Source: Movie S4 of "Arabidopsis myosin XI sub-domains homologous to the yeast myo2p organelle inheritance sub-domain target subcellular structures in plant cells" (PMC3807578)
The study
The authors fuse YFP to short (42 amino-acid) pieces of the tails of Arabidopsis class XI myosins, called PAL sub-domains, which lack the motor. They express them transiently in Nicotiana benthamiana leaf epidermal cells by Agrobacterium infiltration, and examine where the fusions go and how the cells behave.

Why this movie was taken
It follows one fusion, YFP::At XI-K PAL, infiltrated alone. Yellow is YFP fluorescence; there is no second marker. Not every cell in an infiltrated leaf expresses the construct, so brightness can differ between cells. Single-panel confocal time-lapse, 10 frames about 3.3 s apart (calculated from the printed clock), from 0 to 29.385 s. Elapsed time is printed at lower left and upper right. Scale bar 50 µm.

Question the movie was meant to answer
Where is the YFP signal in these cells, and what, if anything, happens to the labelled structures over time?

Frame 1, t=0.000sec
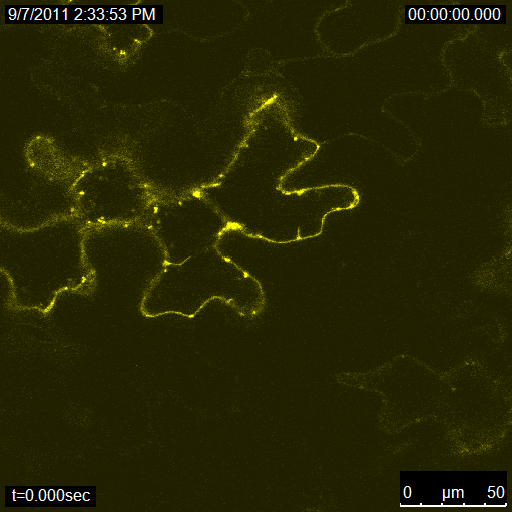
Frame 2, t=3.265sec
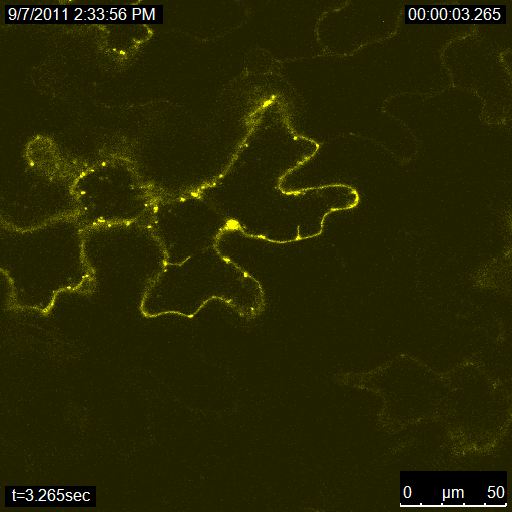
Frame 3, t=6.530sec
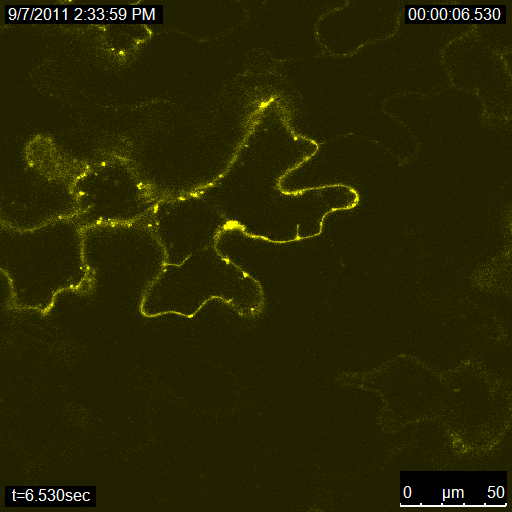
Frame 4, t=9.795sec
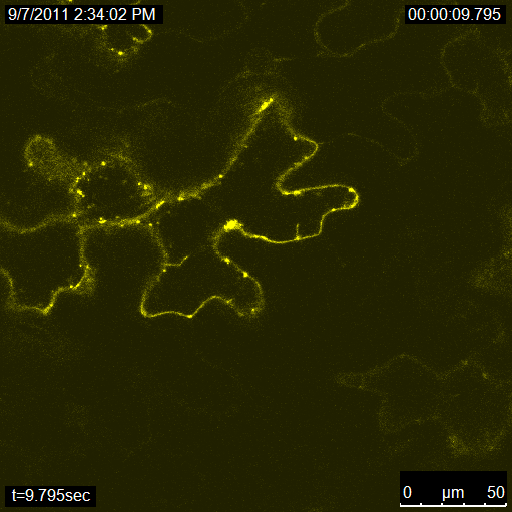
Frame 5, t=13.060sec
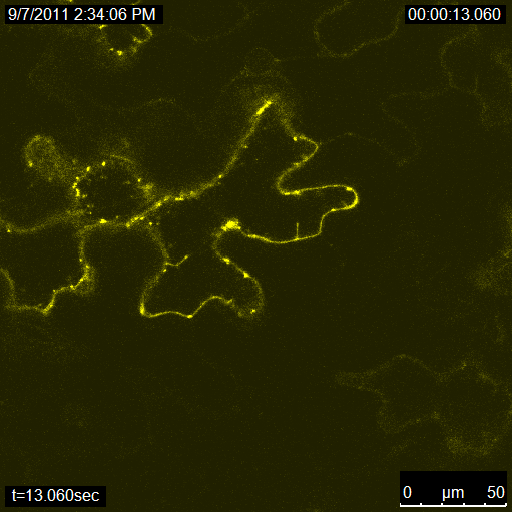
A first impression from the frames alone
Spike lengthens for 26 s, then appears to separate from its base. Frames show: the spike rises nearly perpendicular to the cortex from almost the same site and grows from about 5 to 14-15 µm, faster after 16 s, with a bright end late on. In the last frame the tip draws back slightly, the lower part disappears over about 4 µm, and the rest stays visible and nearly straight. Known: transvacuolar strands extend, slide and retract with actin, and each must join cytoplasm somewhere. Inference: a new strand may be extending, then tilting or sliding so its foot leaves the section. Severing of the labelled thread, leaving only unlabelled tonoplast-bounded cytoplasm, is a more unusual option. A fixed tilted strand crossing the plane would not lengthen steadily at constant focus.

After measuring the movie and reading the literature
Thin cytoplasmic thread lengthens, then loses its foot
In one leaf cell a thin glowing line standing in the vacuole lengthened from about 6 to 15 micrometres in 26 seconds and then its foot faded from view, which is probably an ordinary moving cytoplasmic strand or sheet seen in one optical slice, although a real break cannot be ruled out.

Plant epidermal cells are mostly vacuole, crossed by strands and sheets of cytoplasm that form, slide and vanish. This report concerns one spike in one cell expressing YFP::At XI-K PAL. The decisive tests, a z-stack and a tonoplast marker, are not available.

What is seen. A line about two pixels wide stands on the lower cortex of the right-hand lobe. It lengthens in 8 of 8 steps, from 5.7 to 15.1 µm in 26 s, at 0.14-0.29 µm/s at first and up to 0.87 µm/s later. Its signal per unit length stays level, so a fixed amount of label is not being drawn out. The tip brightens from frame 7. In frame 10 the tip draws back 1.4 µm and the foot fades over 2.4-3.8 µm. Lateral drift runs across the spike, and cortex width shows no trend.

What 'separates' can mean. The lower gap still holds 33-46% of the earlier signal, above all 14 control strips in that frame and broader than a dimmed narrow shaft. This fits a foot out of focus. But 2 of 140 strips pooled over the movie are as high, and the upper gap is close to background: 16% of pooled strips match it. One frame cannot settle it. A second strand in the cell loses its inner part, leaves a dot, and a spur returns by frame 10. In Movie2 a strand fades while a bright body stays; the whole sequence is in 0 of 5 other movies.

The tip is sharp, with no haze beyond it in frames 1-8; weak excess appears in frames 9-10. This counts against a round strand leaving the slice gradually, and fits a sheet seen edge-on with a thick rim, or a sharp bend. That is inference, as are the role of actomyosin and any effect of the construct.

In print. The source paper uses Movies S1-S4 to say labelled organelles move. Its XI-K panels in Figures 2, 3, 4, 6 and 8 show no such event that I could see. The nearest paper, on Arabidopsis RBB1, reports label at the tips of elongating transvacuolar strands, plain GFP at strand tips, and a possible sheet geometry. What is left as new is only the foot loss in one frame.

Verdict: a real event, most likely ordinary strand or sheet remodelling (about 0.75). True parting or extreme thinning remains at about 0.15.

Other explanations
1. True parting or extreme thinning near the base: about 0.15. For: upper gap close to background, straight distal piece, 1.4 µm tip pull-back. Against: broad residue low in the gap, little recoil, one frame. 2. Fixed tilted structure carried through the plane by focus drift, no real movement: about 0.08. For: uneven lateral drift makes some z drift plausible. Against: no trend in cortex width; the other strand shortened while this one grew, though opposite tilts would do that. 3. Tubular organelle inside a strand, with a Golgi stack or mitochondrion at the tip: not separable from the best reading; the paper puts XI-K PAL on Golgi, mitochondria and nuclear envelope. 4. Image artefact (repeats, bleaching, lateral drift): under 0.02.

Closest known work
PMC4411111 (opened, passages), nearest: in Arabidopsis 3xYpet-RBB1 stays at the tip of transvacuolar strands as they elongate, plain GFP also labels strand tips, and the authors say such structures may be cross-sections of membrane sheets. Same: lengthening strand with a bright tip in the vacuole. Differs: species, LysoTracker-stained vacuole, no foot loss in the passages read. Left as new: only the single-frame foot loss and these rates in one N. benthamiana cell. PMC1190192 (opened, passages): strands and large sheets cross tobacco vacuoles and survive plasmolysis; no free-ended growth in the passages read. PMC4033215 (opened, only the abstract returned): ER tubules elongate and retract, influenced by myosin XI; a different structure. PMC1802837 (opened, passages): YFP myosin XI tails on moving organelles; no strand result returned. PMC5815851 (abstract only): stromules extending along microtubules; a different thread.

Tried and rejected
Lateral drift as cause of lengthening: rejected, it runs across it. Bleaching and repeated frames: rejected. Stretching of a fixed amount of label: rejected. Haze beyond the tip: none in frames 1-8 (0.7-4.8 per row, SE about 4), while a related measure past the kinked left strand gives 4.7-7.7 per pixel in frames 1-4 (below -0.5 beneath it), so haze can be detected; in frames 9 and 10 there is a weak excess, 19.1 and 13.5, unresolved. Gap residue: my first report used only four control strips of the same frame; against 140 pooled strips it is less secure, 1.4% as high in the 5-9 px band, 6.4% at 6-9 px and 16% at 7-10 px. The strips overlap, so these are not independent. The breadth test weakens too at 6-9 px (3.5% of simulations as broad). A first tip-finder gave false tips from noise and was replaced.

